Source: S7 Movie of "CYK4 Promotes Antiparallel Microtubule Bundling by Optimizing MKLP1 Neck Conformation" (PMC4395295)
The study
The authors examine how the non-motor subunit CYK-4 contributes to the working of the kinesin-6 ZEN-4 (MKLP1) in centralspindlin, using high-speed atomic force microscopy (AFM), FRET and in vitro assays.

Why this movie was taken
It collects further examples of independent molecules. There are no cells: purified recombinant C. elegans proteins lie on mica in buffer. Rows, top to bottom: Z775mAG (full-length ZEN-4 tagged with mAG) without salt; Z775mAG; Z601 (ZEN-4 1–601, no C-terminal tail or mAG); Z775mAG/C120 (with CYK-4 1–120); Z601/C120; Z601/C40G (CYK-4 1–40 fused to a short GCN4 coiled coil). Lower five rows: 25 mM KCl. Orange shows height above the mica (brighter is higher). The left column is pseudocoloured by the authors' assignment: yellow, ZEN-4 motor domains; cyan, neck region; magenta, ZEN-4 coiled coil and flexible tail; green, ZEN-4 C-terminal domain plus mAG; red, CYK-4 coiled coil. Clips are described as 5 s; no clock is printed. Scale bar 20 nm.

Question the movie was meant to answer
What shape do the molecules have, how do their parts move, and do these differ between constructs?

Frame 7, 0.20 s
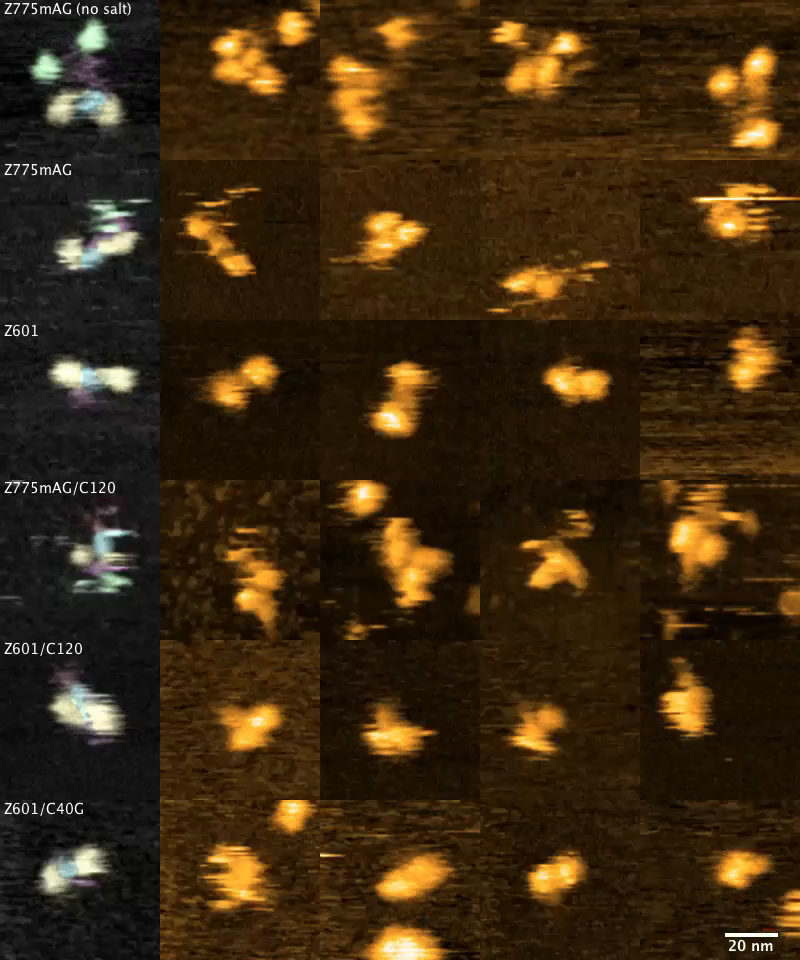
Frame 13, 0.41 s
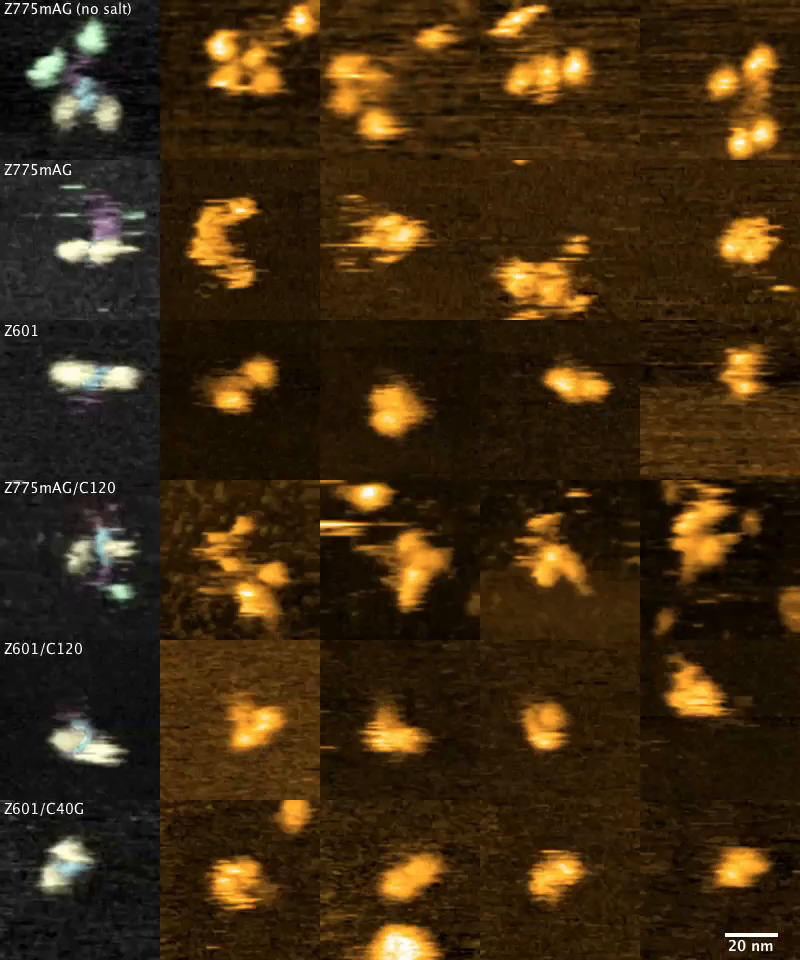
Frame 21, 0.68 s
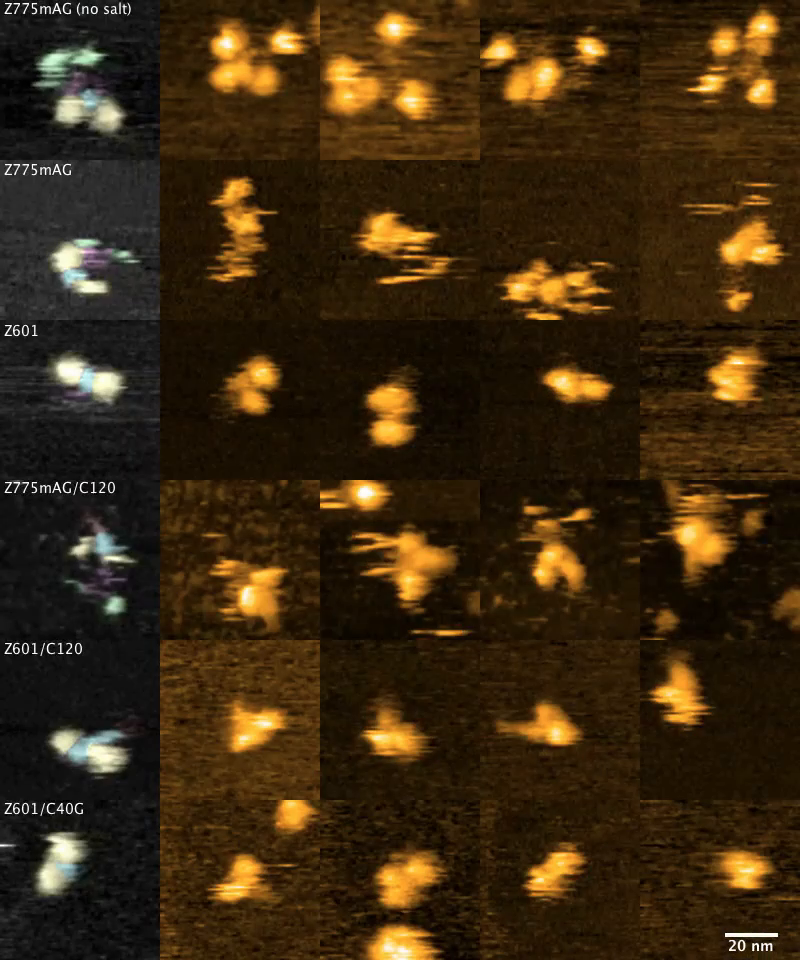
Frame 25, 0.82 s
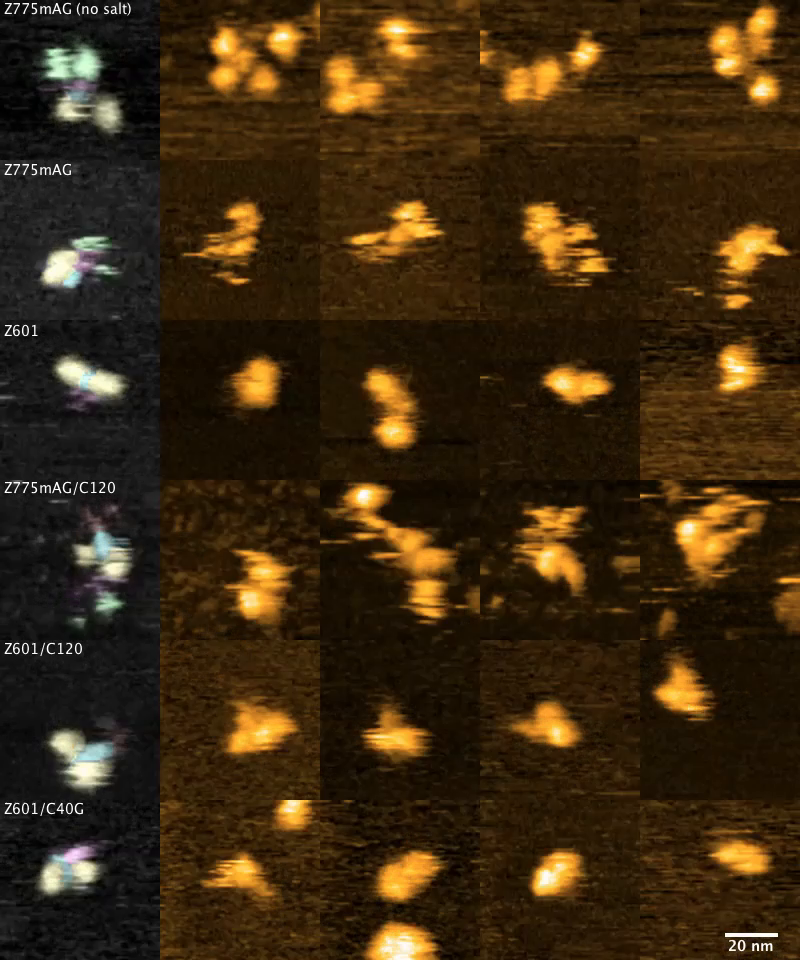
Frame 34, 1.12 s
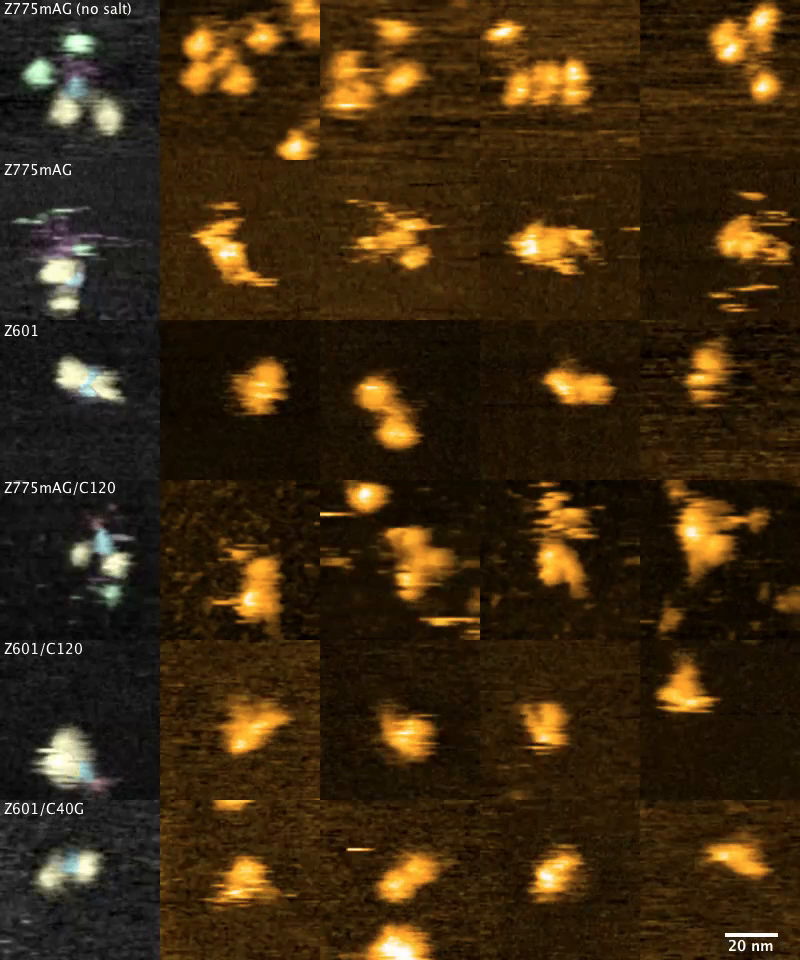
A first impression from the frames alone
The assigned Z601/C40G makes recurrent excursions into extended or odd shapes, and these are the scans left unassigned. Seen: the molecule is grey at about 0.14, 1.84, 2.41, 3.47-3.84, 4.29 and 4.83 s. Several of these scans show a long two-lobed or zigzag chain (0.14, 3.47-3.57, 4.29, 4.83 s), and the 1.84 s scan looks multi-lobed. Shapes with motors flanking a neck return between them, and more of the grey scans fall in the second half. Inference: these may be brief losses of neck order, such as partial release of the CYK-4 1-40 segment or neck unzipping and rebinding. It also matters for the comparison: the assigned motor spacing omits scans in which this complex is least ordered, so assigned averages may overstate its compactness.

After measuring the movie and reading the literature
Uncoloured scans are ambiguous, not stretched-out, motor molecules
In a recording of one kinesin-6 motor complex, the scans its authors left uncoloured often lack two clear lumps, but over the whole 30 s they are no longer than the coloured scans and their two halves sit slightly closer together, so they do not show the complex opening up or losing its partner.

Centralspindlin joins two ZEN-4 motors through a neck to which CYK-4 binds. The first reader saw that one Z601/C40G molecule is uncoloured in its oddest scans, and suggested that the neck briefly opens or CYK-4 1-40 partly lets go.

First, what could not be tested. There is one assigned C40G molecule, no occupancy signal for C40G, no tip-force record and no access to the distance tables. Also, my simulation of a rigid two-lobed molecule at the measured speed produced no zigzags, 0 of 120. The mechanism behind the shapes therefore stays inferred.

The observation is half right. Ten of fifty scans are grey, where the reader said. The clip is the opening of S6, which has 86 grey scans in 300. Scans without exactly two peaks are 35/86 grey against 22/214 coloured, so grey scans really are odder. In the clip, four of ten also exceed 28 nm, against 6/40 coloured, a trend that does not reach significance. Over 30 s the trend vanishes: 10/86 against 22/214. Lobe distance is smaller in grey scans, 9.0 against 10.3 nm, even when their clustering is preserved and the most compact bout is removed. Mean span is not clearly different. If the published averages omit these scans, which the Methods do not say, compactness would be slightly understated, not overstated.

Opening is measurable by this method: distances above 15 nm occur in 33/300 scans of CYK-4-free Z601 but 0/300 with C40G and 0/300 with C120, one molecule each. The paper's own C120 loss widens the motors, and in solution C40G raises FRET at least as well as C120. Release without opening is not excluded.

I conclude that grey mainly marks scans that were hard to assign, for this molecule, with inconsistent annotation contributing: 51/86 grey scans have two peaks. Other movies have almost none (7/300, 1/138, 1/170, 0/300); C120's visible protrusion may help assignment, which is inference. Line-by-line imaging of a fast-jiggling molecule is the likeliest cause of the zigzags. For it: rougher lines and one half-caught scan. Against it: equal movement between scans and the simulation. Kubo and colleagues already described such distortion and treated a centralspindlin movie.

What is left is one compact bout, 7.5-9.6 s of S6, grey in 20/22 scans, with a faint spot nearby at its onset. It is the opposite of the proposed opening, and one event in one molecule. Blind fitting of many C40G molecules at faster scan rates would settle it.

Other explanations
1. Neck opening or partial release of CYK-4 1-40 (about 7%). For: grey scans 2 and 54 have D 14.7 and 14.5 nm; clip trend to long spans (4/10 against 6/40); the assigned molecule has more spans over 28 nm in S7 (0.26) than the four other C40G molecules (0.00-0.10). Against: coloured scans 25 and 53 reach 14.2 and 14.1 nm; D>15 nm in 0/300 C40G and 0/300 C120 scans but 33/300 Z601 scans without CYK-4 (one molecule each); loss of C120 widens D from 12±3 to 16±6 nm in the paper; in solution C40G raises homo-FRET at least as much as C120 (Fig 7D). Occupancy of CYK-4 was not visible, so brief release without opening is untested.
2. Real compact or stacked arrangement, or re-adsorption, for part of S6 (about 30%; can coexist). For: scans 75-96 D 7.2±1.5 nm, 20/22 grey, including 11 consecutive scans below 7.5 nm; longest such run is 5 in S5 and 3 in S3. Against: one bout, and its volume varies widely (291-899).
3. Scan or tip noise (about 10%). Background noise is not higher in grey scans (0.04 against 0.05 nm). Line roughness is slightly higher (0.30 against 0.29). Tip force was not recorded: untested.
4. Inconsistent annotation (about 35% as a contributor). For: 51/86 grey scans have two peaks, and 22/214 coloured scans have three or more.

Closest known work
Nearest opened: PMC7592071 (Kubo 2020, passages read). Same: explains that a scan of a moving molecule can miss or duplicate parts and look shrunk or stretched, and applies a smoother to a centralspindlin movie with CYK-4 and mAG. Differs: does not treat C40G, unassigned scans or a compact bout.
PMC4395295 (source, opened): CYK-4 brings the motors closer; C120 loss widens them. Differs: no account of the grey scans.
PMC7876049 (Maruyama 2021, passages read): restates about 13 nm head distance and restriction by CYK-4; its own data are bead motility.
PMC4838857 and PMC7496922: seen in search results only, not opened.
Left as new: only that grey scans in this one molecule are not longer (10/86 against 22/214), and one 2 s compact bout (1 of 1 assigned molecule).

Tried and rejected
Distance between peaks gave no significant difference (11.3 against 12.0 nm, p=0.13); it is undefined for one-peak scans, so a two-Gaussian fit was used. Area, solidity, background noise, orientation and inter-scan motion do not explain grey. Grey scans are rounder (eccentricity 0.76 against 0.82) at four thresholds. Ordinary p values were replaced by circular shifts where it mattered, because D is autocorrelated (0.42 at lag 1); the shorter mean span then lost significance. Raw spans of S7 molecules use a threshold set by each image, and column 1 is on a different colour scale, so they are weak; they favour the first reader slightly (0.26 against 0.00-0.10), while Z601/C120 runs from 0.02 to 0.94. The simulation does not reproduce the zigzags at the measured speed. Corrections to my first draft: the clip's coloured scans with three or more peaks are 5/40, not 4/40, and the grey episodes are five single scans plus one run. Volumes and areas are relative, from a height scale recovered from the colour map.

